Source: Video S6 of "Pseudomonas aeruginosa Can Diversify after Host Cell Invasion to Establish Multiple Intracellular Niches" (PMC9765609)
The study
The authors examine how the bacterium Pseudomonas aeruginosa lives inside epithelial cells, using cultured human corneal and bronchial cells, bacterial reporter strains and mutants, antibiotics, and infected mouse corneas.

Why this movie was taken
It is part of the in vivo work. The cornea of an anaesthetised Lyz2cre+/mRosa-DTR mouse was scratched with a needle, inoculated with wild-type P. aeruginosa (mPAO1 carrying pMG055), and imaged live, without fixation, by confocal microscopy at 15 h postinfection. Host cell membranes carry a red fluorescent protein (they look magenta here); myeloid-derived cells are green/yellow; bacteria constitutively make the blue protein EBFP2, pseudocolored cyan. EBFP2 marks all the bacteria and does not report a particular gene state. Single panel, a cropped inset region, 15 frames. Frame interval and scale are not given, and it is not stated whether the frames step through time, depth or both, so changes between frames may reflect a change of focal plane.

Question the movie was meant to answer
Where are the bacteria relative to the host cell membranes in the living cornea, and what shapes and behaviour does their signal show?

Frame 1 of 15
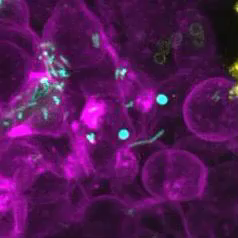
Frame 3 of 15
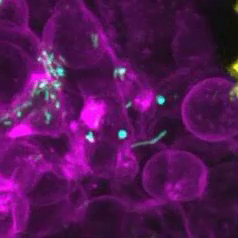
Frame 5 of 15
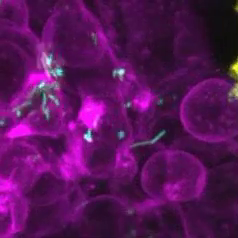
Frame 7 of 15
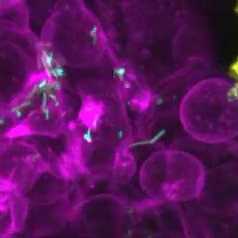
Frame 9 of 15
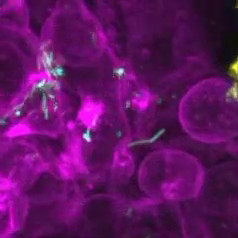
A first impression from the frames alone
Two separate round bodies fade almost in parallel while nearby rods and the thread persist. Seen: both bodies start as smooth, saturated discs much wider than a rod. They stay circular as they shrink and dim over frames 1-5, one slightly ahead of the other, and leave specks. No rods are seen spilling out around them, and the thread close to one of them hardly dims. The notes favour packed vacuoles and count loss of depth among the causes. However, the host membranes around them are nearly static in frames 1-5, and the coordinated membrane changes that suggest depth loss come mainly at frames 10-12. Inference: the bodies may be a different class of object with their own decay. Options are vacuoles whose bacteria lose EBFP2 together, rounded wall-deficient or dying bacteria, or autofluorescent host particles that bleach faster than EBFP2. Smooth dimming without dispersal argues against sudden vacuole rupture that frees intact fluorescent bacteria.

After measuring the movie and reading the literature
Blue dots in infected cornea fade; rods persist
In one living infected mouse cornea, two bright blue dots that had been read as bacteria packed in host vacuoles lost most of their light in about 25 minutes, while most nearby rod-shaped bacteria kept theirs; the cause is unknown, and ordinary fading of the blue signal is at least as likely as anything the bacteria did.

Two of two round blue bodies fade, in one recording of one eye. From frame 1 to 5 body A keeps 28% and body B 7% of its blue signal, while the thread beside A stays at 106%. Frame matching to the parent Video S4 and its time stamps make this about 25 min. Six of six tracked controls keep at least 73%. In a wider census, 14 of 16 other small blue objects keep at least 63%; of the two exceptions one is a rod that moved. Persistence of rods is not perfect: the left cluster falls to 68%.

The discs are saturated on the display. Clipped fits give nearly constant width, about 1.1 um, with falling brightness, so roundness and shrinking are largely display effects. Roundness is the paper's argument for a vacuolar membrane, and it is weaker than it looks.

Loss of depth can be tested in S4. Its side panels show the block losing its deep face, which should reach the displayed slab only near frame 10, when membranes here do change. Tissue registration holds to about 0.65 um. The slab position is inferred and the bodies are not in those panels, so this is unlikely rather than excluded. Uniform bleaching fails on the flat thread.

In the same field, three lobes of one larger host structure lose a smooth, saturated glow, leaving rods. The right lobe fades later, which first suggested rupture one compartment at a time. Two further tests went against that. Below saturation the glow decays at similar rates in left and right lobes, mostly 7-17 min, close to A and B; and no blue halo appears around bodies or lobes. Different starting brightness hidden by saturation is enough to explain the timing.

The best reading is therefore an unrenewed blue pool that fades: host autofluorescence, or protein in or from dead bacteria, while living rods hold their signal. Against it, EBFP2 that fades this fast should also fade in the thread unless renewed quickly, and A and B do not share step-by-step rates. Acid quenching in vacuoles, known in cultured cells, stays open. Cause and mechanism are untested: no spectrum, uninfected cornea, unscanned field or raw stack is available.

The paper shows both bodies in Fig. 9 at the first time point, calls this population stationary, and in the passages searched does not mention fading. Known explosive lysis of round cells is mostly faster and in biofilms; reported dispersal of vacuole-like structures in the cornea spreads rods. What is new is small: selective fading of two bodies, and a caution about reading saturated discs as vacuoles.

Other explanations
1) Leak or rupture emptying the compartments (about 15%; lowered after). For: selective loss, rods left in the lobes. Against: no halo rise, similar decay rates; 6 min sampling could miss a fast dispersal. 2) Quenching or breakdown of EBFP2 in an acidifying vacuole (about 10%). For: acidified P. aeruginosa vacuoles are reported in cultured corneal cells (PMC3776860). Against: no pH probe; would not obviously explain the large lobes. 3) Loss from the imaged depth (about 8%). Against: S4's side panel shows the block's deep face at 113, 110, 107, 104 px at times 2-5 and 86 at time 10, while guide lines put the displayed slab at 52-86, so clipping should begin near frame 10, when membranes change here; tissue shift is at most 2 px, about 0.65 um, through frame 12. For: the slab reading is inferred, the bodies are not in the side panels, and a body at the slab edge could leave. 4) Stationary vacuole of live packed bacteria, with no further event (about 8%). Against: does not predict the loss; a dense junctional clump keeps 106-125% through frame 10. 5) Uniform photobleaching of EBFP2 alike everywhere (about 4%). Against: flat thread. 6) Single wall-deficient round bacteria (about 5%). For: about 1 um size. Against: reported round cells mostly lyse within 60 s.

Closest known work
Nearest: PMC9765609 (opened; source), same bodies described as vacuolar and stationary; new here is only that 2 of 2 fade selectively and that their disc size is largely saturation. PMC4834629 (opened): rod-to-round change and explosive lysis of P. aeruginosa in biofilms frees cytoplasmic CFP; 86% of round cells last under 60 s, so it differs in speed and setting. PMC3776860 (opened, passages): some P. aeruginosa vacuoles in cultured corneal cells acidify and suppress viability; the searched passages report no fading blue bodies. PMC12339937 (opened, in vivo section): vacuole-like structures in mouse cornea disperse into spreading rods, judged from 20 h images; here signal is lost in place. PMC8853526 (opened, passages): bleb niches and delayed host lysis in vitro. PMC13390426 (abstract only): dual reporter for T3SS populations.

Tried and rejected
Compartment-by-compartment rupture: my earlier favoured reading, weakened by the halo and unsaturated-rate tests. Depth loss as main cause for frames 1-5: rejected from S4 block edges and tissue registration. Uniform bleaching or gain change: rejected by flat thread and red channel. True shrinking disc: not needed. First clipped fits used swapped coordinates and were discarded. First inset-to-S4 match failed (0.30-0.40) because it used the wrong panel scale; a scale search succeeded. A cyan object at x617 in S4 was a moving rod, not a third fading body. The 'S5 isolated rod' box was empty and the automatic yz range in a check caught the guide panel; neither was used. Display colour of unsaturated bodies (yellow/cyan 0.24-0.35) resembles a clump and rods (0.24-0.35): weak evidence against autofluorescence, since it is not a spectrum.

